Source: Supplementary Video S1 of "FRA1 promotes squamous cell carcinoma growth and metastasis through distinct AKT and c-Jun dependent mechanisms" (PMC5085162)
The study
The authors silence FRA1, or express an active mutant of it, in human head and neck and skin squamous carcinoma cell lines, and test growth, adhesion, migration and tumour formation.

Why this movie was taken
It is the control half of a scratch-wound pair. FaDu cells (human head and neck squamous carcinoma) carrying a non-silencing control shRNA (shCon) were grown to near confluence, serum starved for 24 h to arrest growth, then scratched with a pipette tip. Single-panel, greyscale, label-free live imaging; no fluorescent marker. Images were taken every 5 min from about 10 h to 24 h after wounding. No clock or scale bar is visible; the scale is not given.

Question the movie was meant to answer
How do control cells at the wound edge behave over this period, and how fast, if at all, do they move, for comparison with FRA1-knockdown cells?

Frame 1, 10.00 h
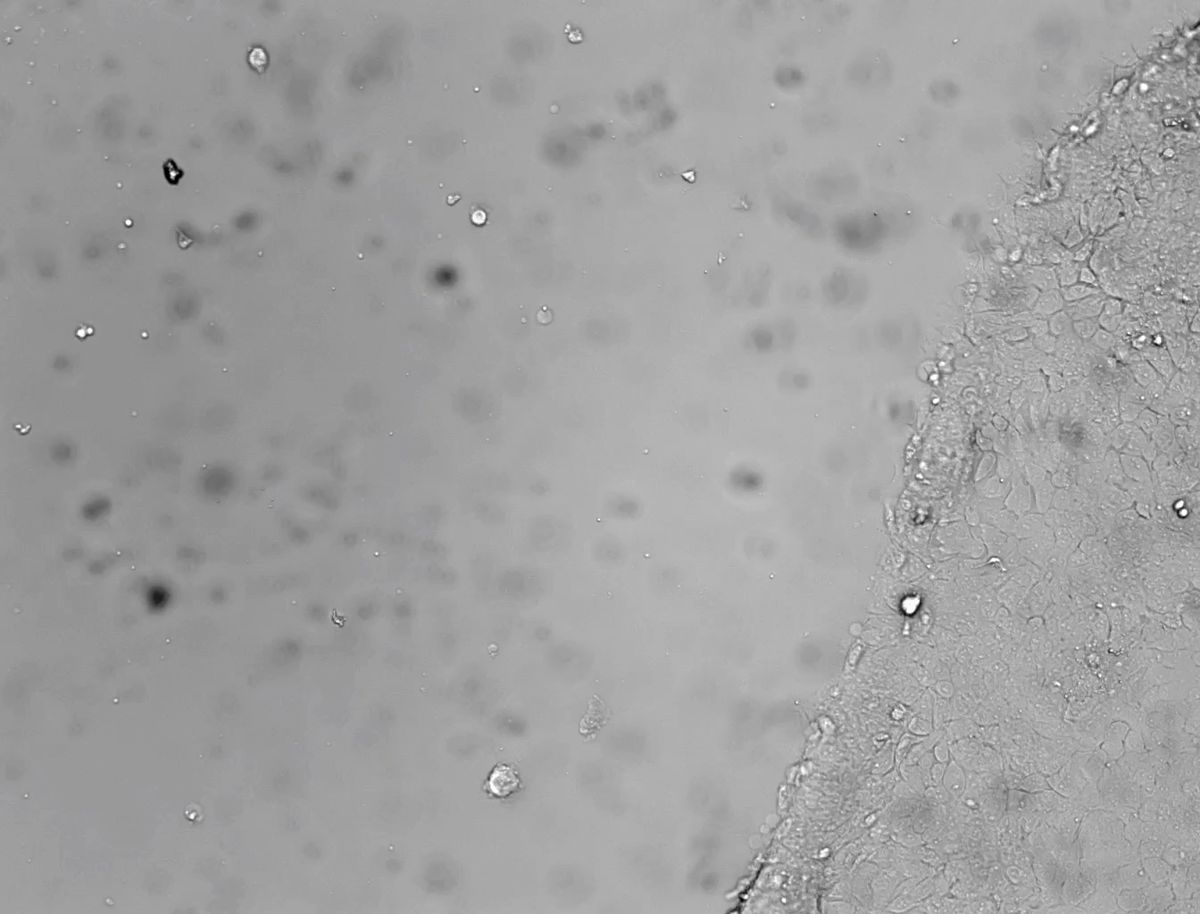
FaDu squamous carcinoma cells keep an epithelial character: they form a sheet joined by cell-cell junctions and anchored to the dish by integrin adhesions. Scratching removes neighbours and contact on one side. In many epithelia, edge cells respond by polarising, Rac and Arp2/3 drive actin-rich lamellipodia forward, new adhesions give traction, and junctions pull the follower cells along. FRA1, an AP-1 subunit, is known from other work to regulate adhesion and motility genes, so this presumed control shows how edge cells behave with FRA1 left intact. Because the cells were serum starved, advance should depend mainly on migration and spreading rather than division, although starvation may also weaken the drive to move.

At 10 h the sheet is still cohesive, with close-packed polygonal cells behind a continuous margin and a wide cell-free area ahead. The edge cells look compact: many are rounded or elongated along the margin, some bordering a thickened, granular band that is probably tissue crumpled by the tip, or crowded cells. Fine hair-like processes project in places, either filopodia or retraction fibres, but no broad lamellipodia or leader-cell fingers are evident, though thin lamellae could escape this contrast. The few isolated rounded bodies in the wound are probably dislodged cells or remnants. One frame cannot show whether the edge is moving.

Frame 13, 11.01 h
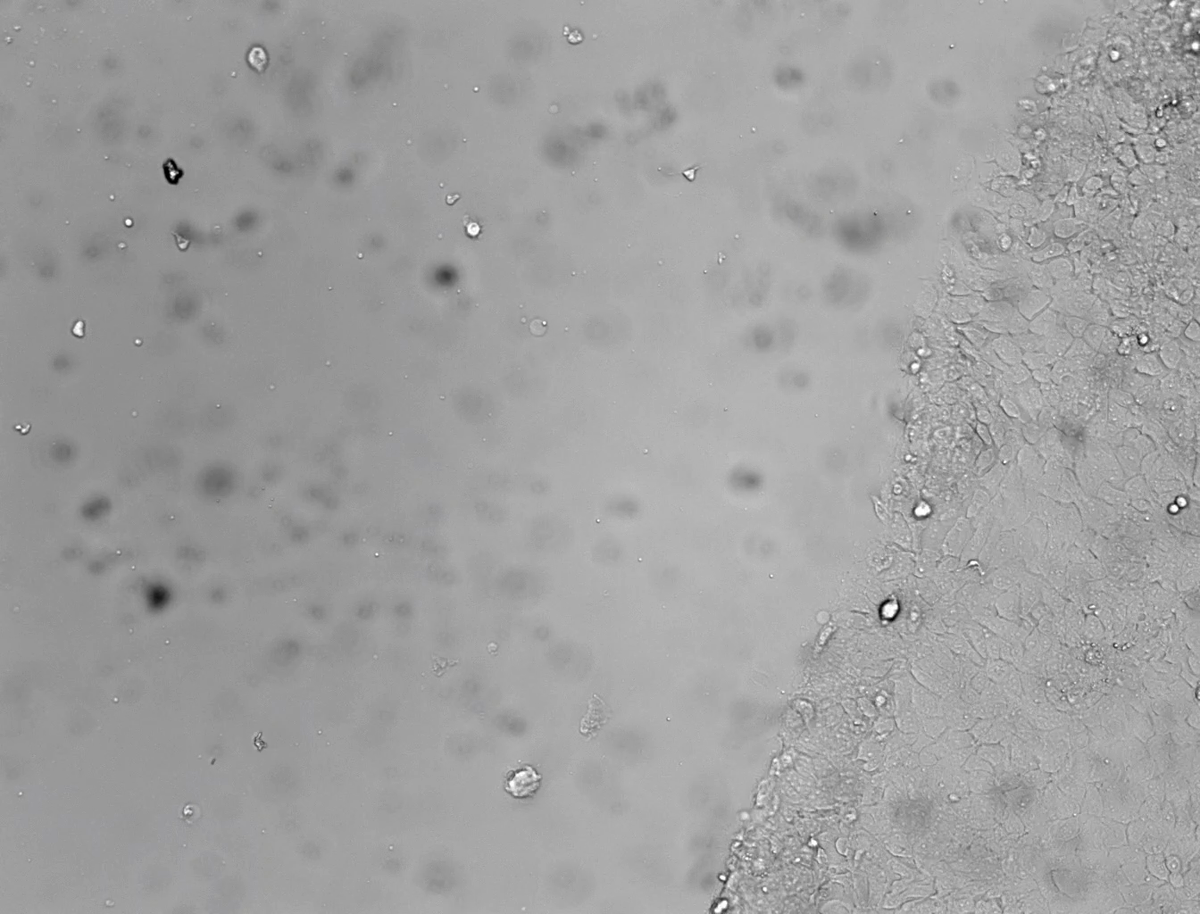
The sheet is now migrating into the wound, with the whole margin advancing gradually by roughly one cell width in an hour and somewhat further along its upper part. Stationary marks and debris in the wound rule out stage drift. Displacement falls with distance from the edge: a refractile cell at the margin and a landmark a few rows back both shift forward, while a deeper doublet moves less than half as far. Cells between them look more elongated toward the gap, as expected if edge cells generate traction and intact junctions pass the tension back. The margin stays cohesive, with no clear leader fingers. Thin lamellipodia probably drive it, but they remain hard to resolve.

Starvation has not arrested every cell. Deep in the sheet, a cell shows a thin, straight bar by about 10.9 h, most likely chromosomes aligned at metaphase. In the granular marginal band, a dark lump already present at 10 h becomes rounder and refractile by about 10.5 h, which suits death or extrusion more than mitosis. A small body in the wound moves faster than the sheet, perhaps a crawling fragment or drifting debris. The advance itself still rests mainly on migration and spreading.

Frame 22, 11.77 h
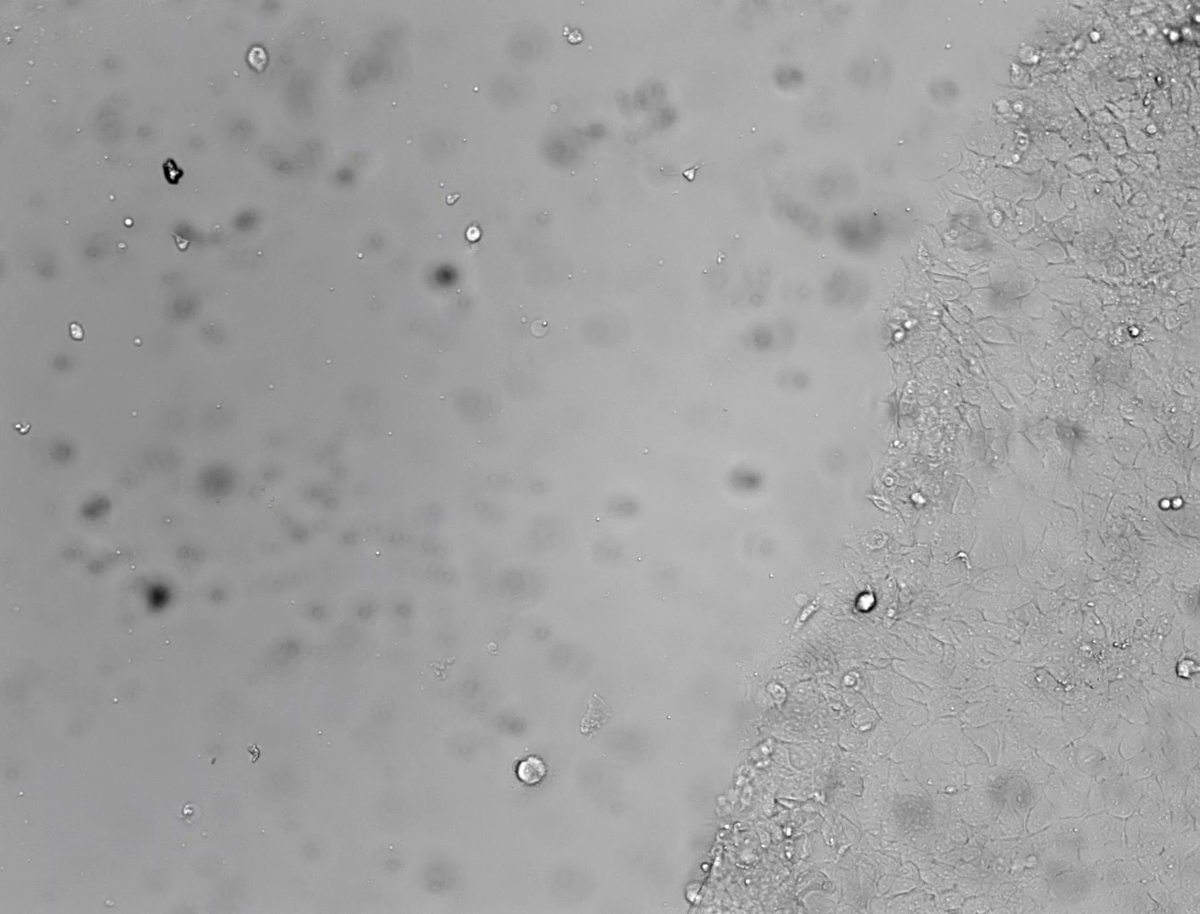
The FaDu sheet keeps moving into the wound as a connected layer, at a steady pace and with no burst or pause. The margin gains roughly another half cell width or slightly more in about 45 minutes, mostly at right angles to the edge, as expected if free-edge polarity sets direction. A refractile cell near the margin moves about one and a half times as far as a landmark a few rows back, and a deeper doublet moves less still, so the displacement gradient persists. More cells behind the edge have pointed, gapward outlines and a marginal cell stretches thinner, consistent with traction passing through intact junctions. No leader finger forms, and lamellipodia remain unresolved.

The deep cell with the chromosome bar has not divided: the bar turns but stays single for about 50 minutes, so its metaphase is already long. The marginal cell that rounded up earlier is now smaller and less bright, with no visible daughters, making death or extrusion likelier than mitosis. An irregular isolated cell in the wound gradually becomes a smooth sphere, probably by losing adhesion; no division is seen.

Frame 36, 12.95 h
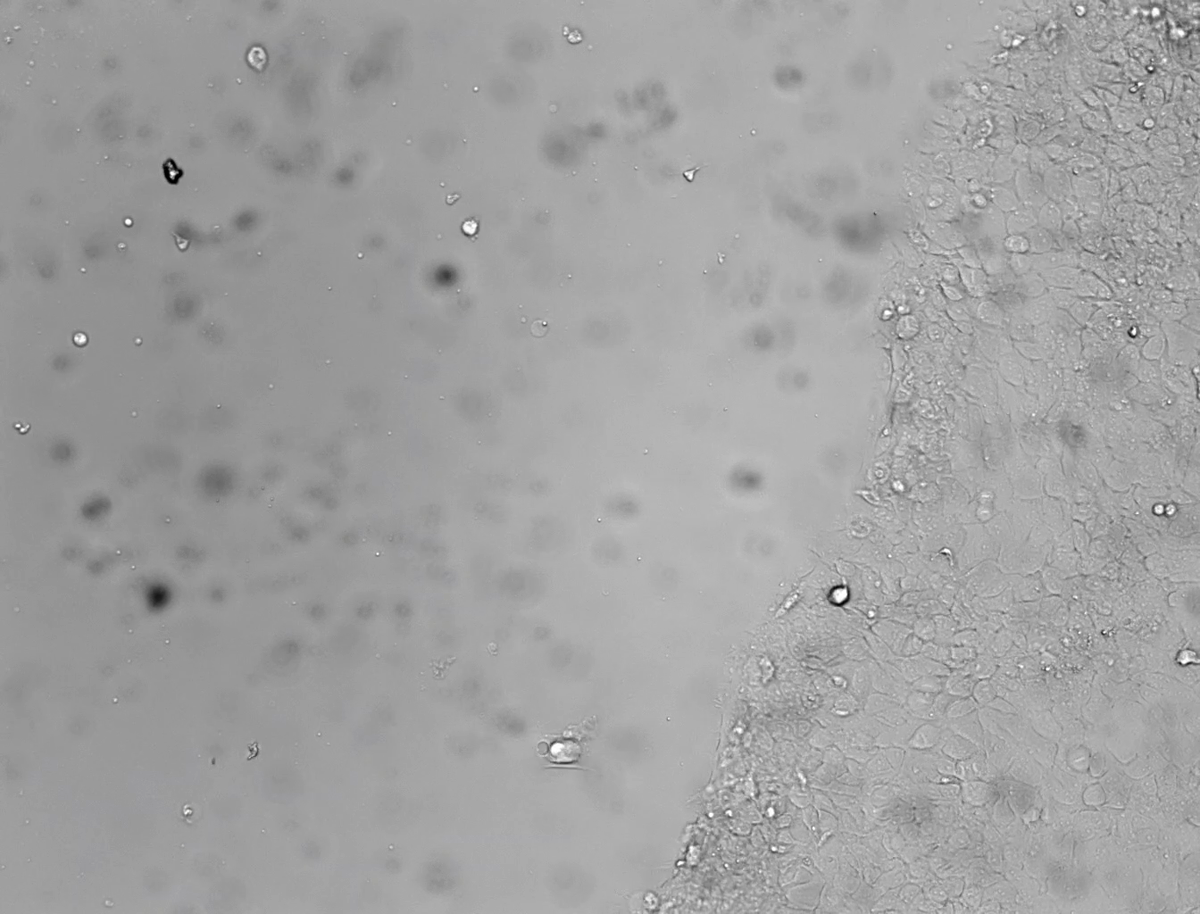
Cells inside the FaDu sheet are dividing while it migrates. Several rows behind the middle margin, two cells each carry a thin bar of aligned chromosomes by about 12.6 h. Each bar becomes two parallel bars by 12.87 h, and one cell is two separate bodies by 12.95 h, which is anaphase followed by cytokinesis. A deeper cell, in metaphase since about 10.9 h, still holds a single turning bar, perhaps because some chromosomes are not properly attached.

The sheet advances as a joined layer, slightly slower than before, gaining about another cell width in a little over an hour. The refractile marginal cell again moves farther than a landmark a few rows back, and the deep doublet moves least, so traction generated near the front still fits. Parts of the margin have a thin, smooth border, either flat lamellae or a contractile actin cable; label-free contrast cannot separate these. No leader finger appears.

Out in the wound, a large rounded cell creeps obliquely along the gap and toward the sheet, then after about 12.6 h extends thin, flat edges, probably on new integrin adhesions. By 12.95 h it touches a granular body that has lain still since 10 h, probably a cell fragment.

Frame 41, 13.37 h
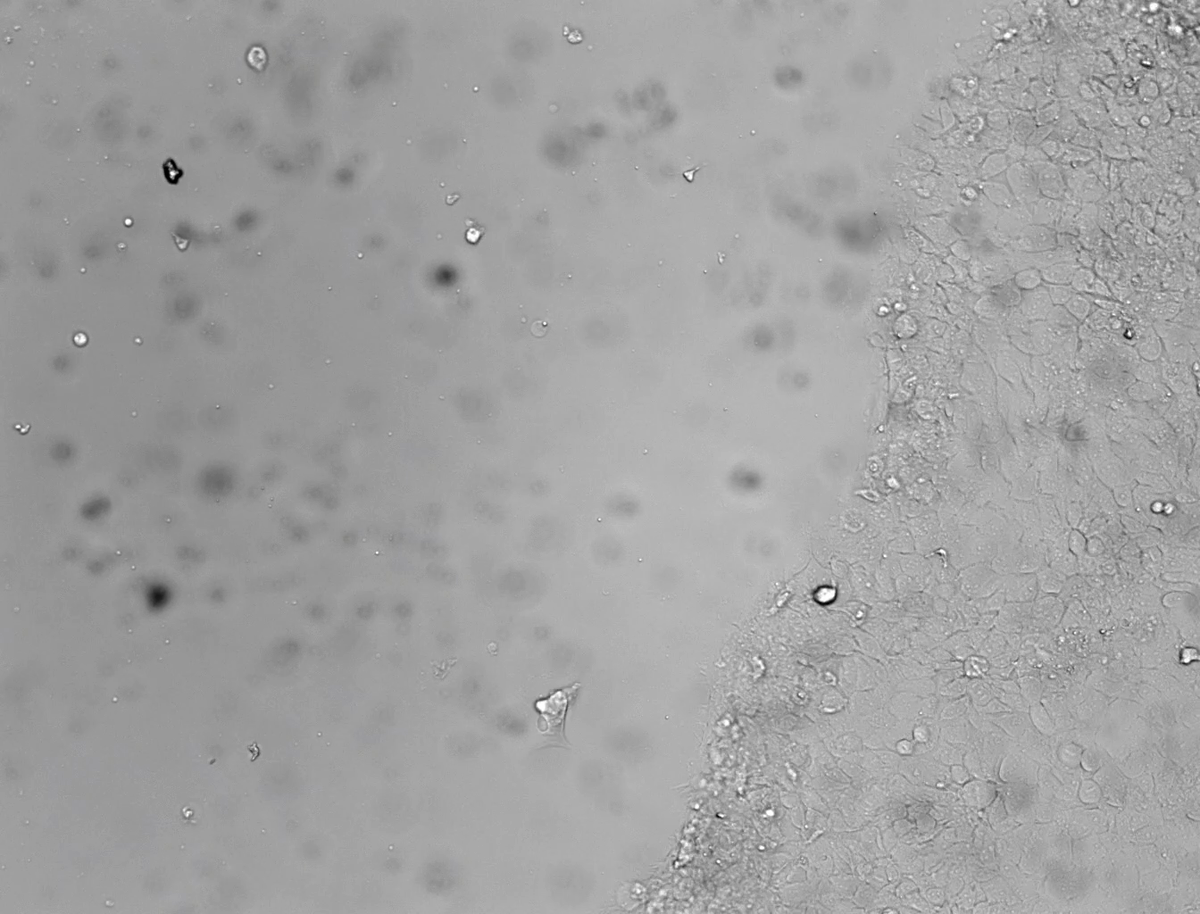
A cell several rows behind the margin completes a division. A bar of aligned chromosomes lies across it from 12.95 to 13.12 h, it is furrowed by 13.29 h, and by 13.37 h two similar-sized round cells sit side by side, so anaphase and cytokinesis took about 15 minutes. Neighbouring round cells also carry bars, including the deep cell held in metaphase for more than two hours. Serum starvation therefore did not arrest every cell, but these divisions add little to the advance.

The sheet keeps moving forward, unevenly. The lower margin and refractile cell advance about twice as far as the middle margin, while the deeper doublet barely shifts. Fine spikes fringe the lower edge, either filopodia or retraction fibres.

In the wound, the spreading cell draws the granular body against itself and carries it as a pointed arm, so its two-lobed form is probably one cell holding a fragment rather than a division. It turns from a flat-based form into an upright, tapered one, mostly by 13.20 h, and moves along the gap, then away from the sheet. It is probably repolarising its actin and adhesions. Another isolated round cell becomes angular by 13.37 h, perhaps beginning to spread.

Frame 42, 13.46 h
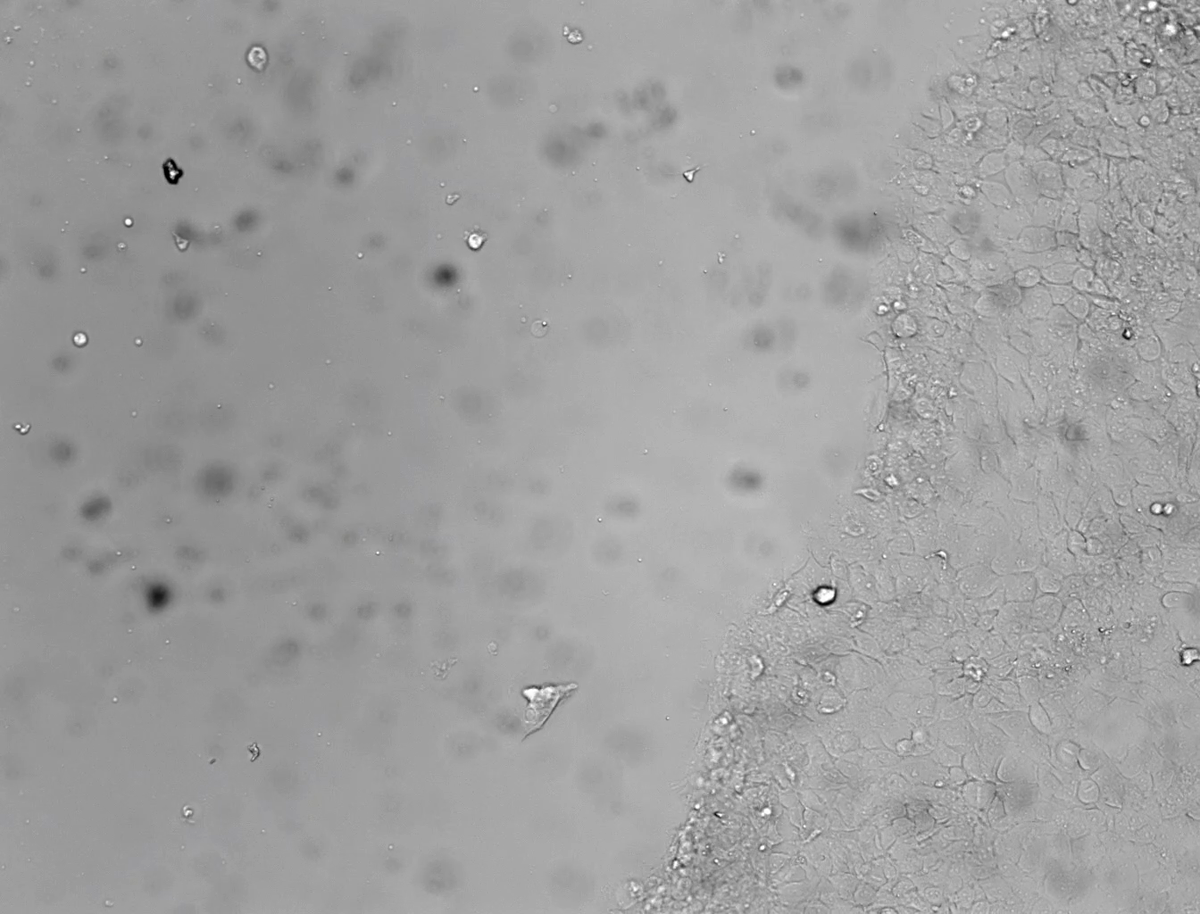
The isolated cell in the wound is remodelling its attachments much faster than the sheet moves. In about five minutes its broad, flat lower edge collapses into a single pointed tail, while its opposite tip, toward the sheet, stays almost fixed and the thick body shifts slightly away from the sheet. That tip is probably the granular fragment the cell has picked up, so it need not be an adhesive foot of the cell itself. Some lower adhesions have probably let go while actomyosin contraction pulled the edge taut between the remaining anchors, leaving the cell triangular. The cell and its fragment remain joined, with no division.

The smaller isolated cell that had become angular rounds up again and shifts slightly, so its earlier change was a brief protrusion or shape fluctuation rather than lasting spreading.

The sheet margin barely moves, as expected from its slow advance over such a short interval. The two daughters behind the margin lose their crisp outline, probably as they begin to flatten.

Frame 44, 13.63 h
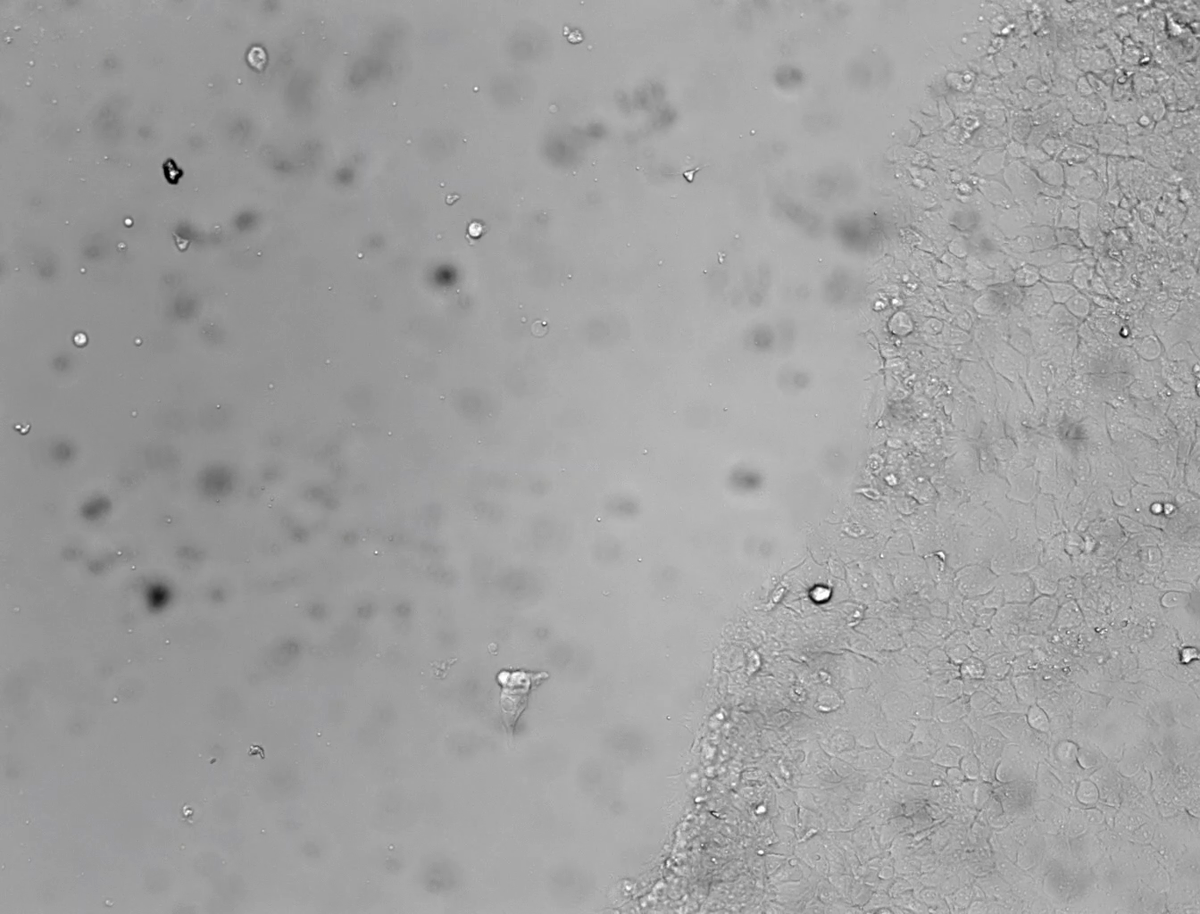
The isolated cell in the wound now moves as a whole, travelling away from the sheet by roughly one sheet-cell width in ten minutes, while nearby debris stays put. Its sheet-facing arm, probably the captured granular fragment, moves with it and shortens, so the fragment is being carried and drawn in rather than holding the cell in place. The pointed tail shifts less and swings beneath the body, turning the slanted triangle upright, as expected if actomyosin pulls the body while the rear adhesions lag. The thick end bulges into rounder lobes, perhaps contraction-driven blebs beside the fragment; no division is seen.

The smaller round cell also shifts along the gap by roughly half to one of its own diameters, either crawling or sliding on weak attachments.

The joined sheet advances only slightly, many times slower than the isolated cell, as expected if junctions and neighbours restrain its cells. The daughter pair behind the margin is now hard to distinguish, consistent with re-spreading.

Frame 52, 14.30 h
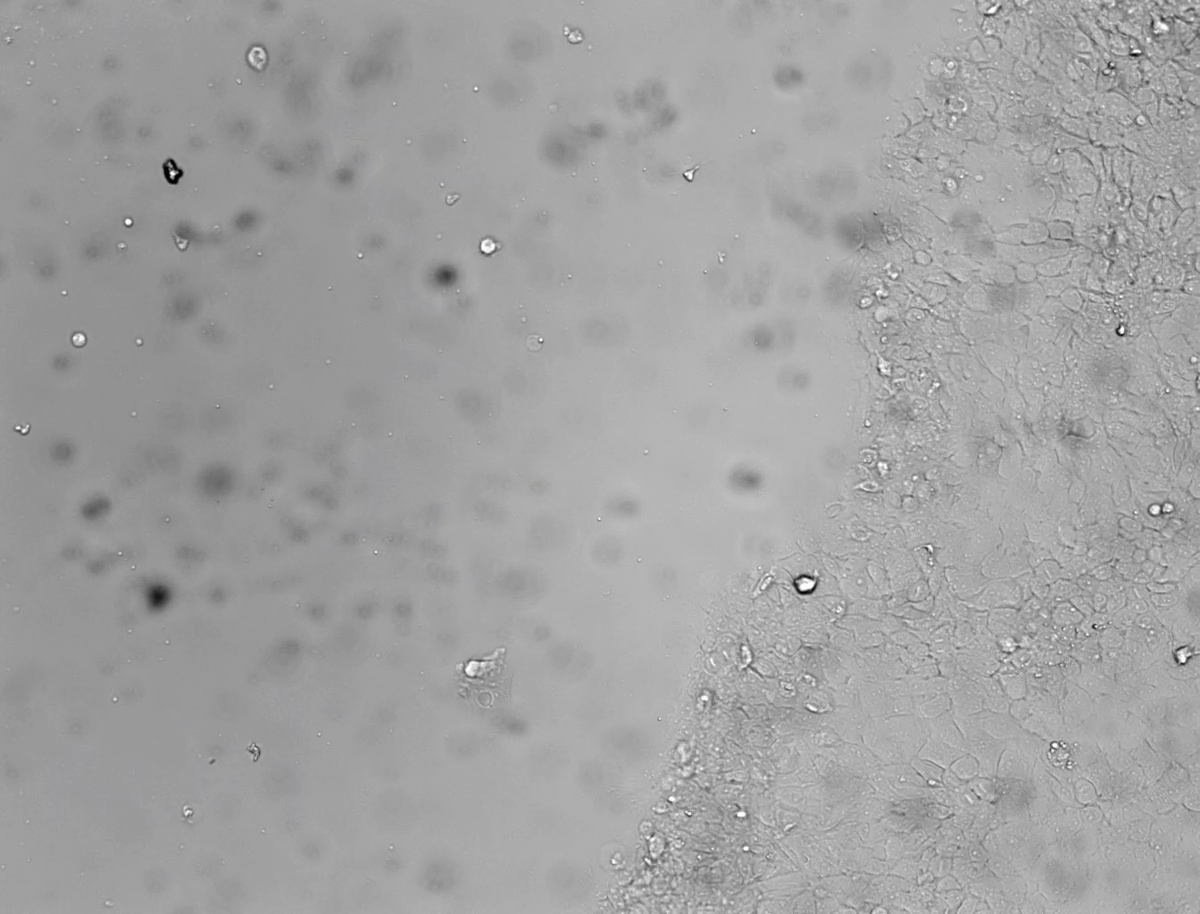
Mitosis in the FaDu sheet now goes wrong as well as right. A large round cell at the middle margin holds its chromosomes in a three-armed, Y-shaped plate until 13.79 h, then cleaves into three similar bodies by 14.05 to 14.13 h, which flatten: a tripolar division. Cancer cells occasionally divide in three or more directions, with uneven chromosome sharing [PMC2289843]. Deeper, the cell that has kept a single chromosome bar since about 10.9 h bursts into blisters at 14.05 h, only five minutes after the bar was last seen, so it probably died in mitosis after about three hours in metaphase. A neighbour below the middle rows divides normally, its bar becoming two by 14.22 h.

The sheet advances steadily, most clearly along its lower margin and at the refractile cell, while the deep doublet hardly moves.

The isolated wound cell keeps crawling away from the sheet. Its tail thins and retracts between 13.71 and 13.88 h, so the trailing adhesions probably released. The cell becomes squat and four-sided, then thins into a flatter skirt by 14.30 h, suggesting new Rac-driven protrusion; a clear round outline in the skirt is probably a vacuole or bleb.

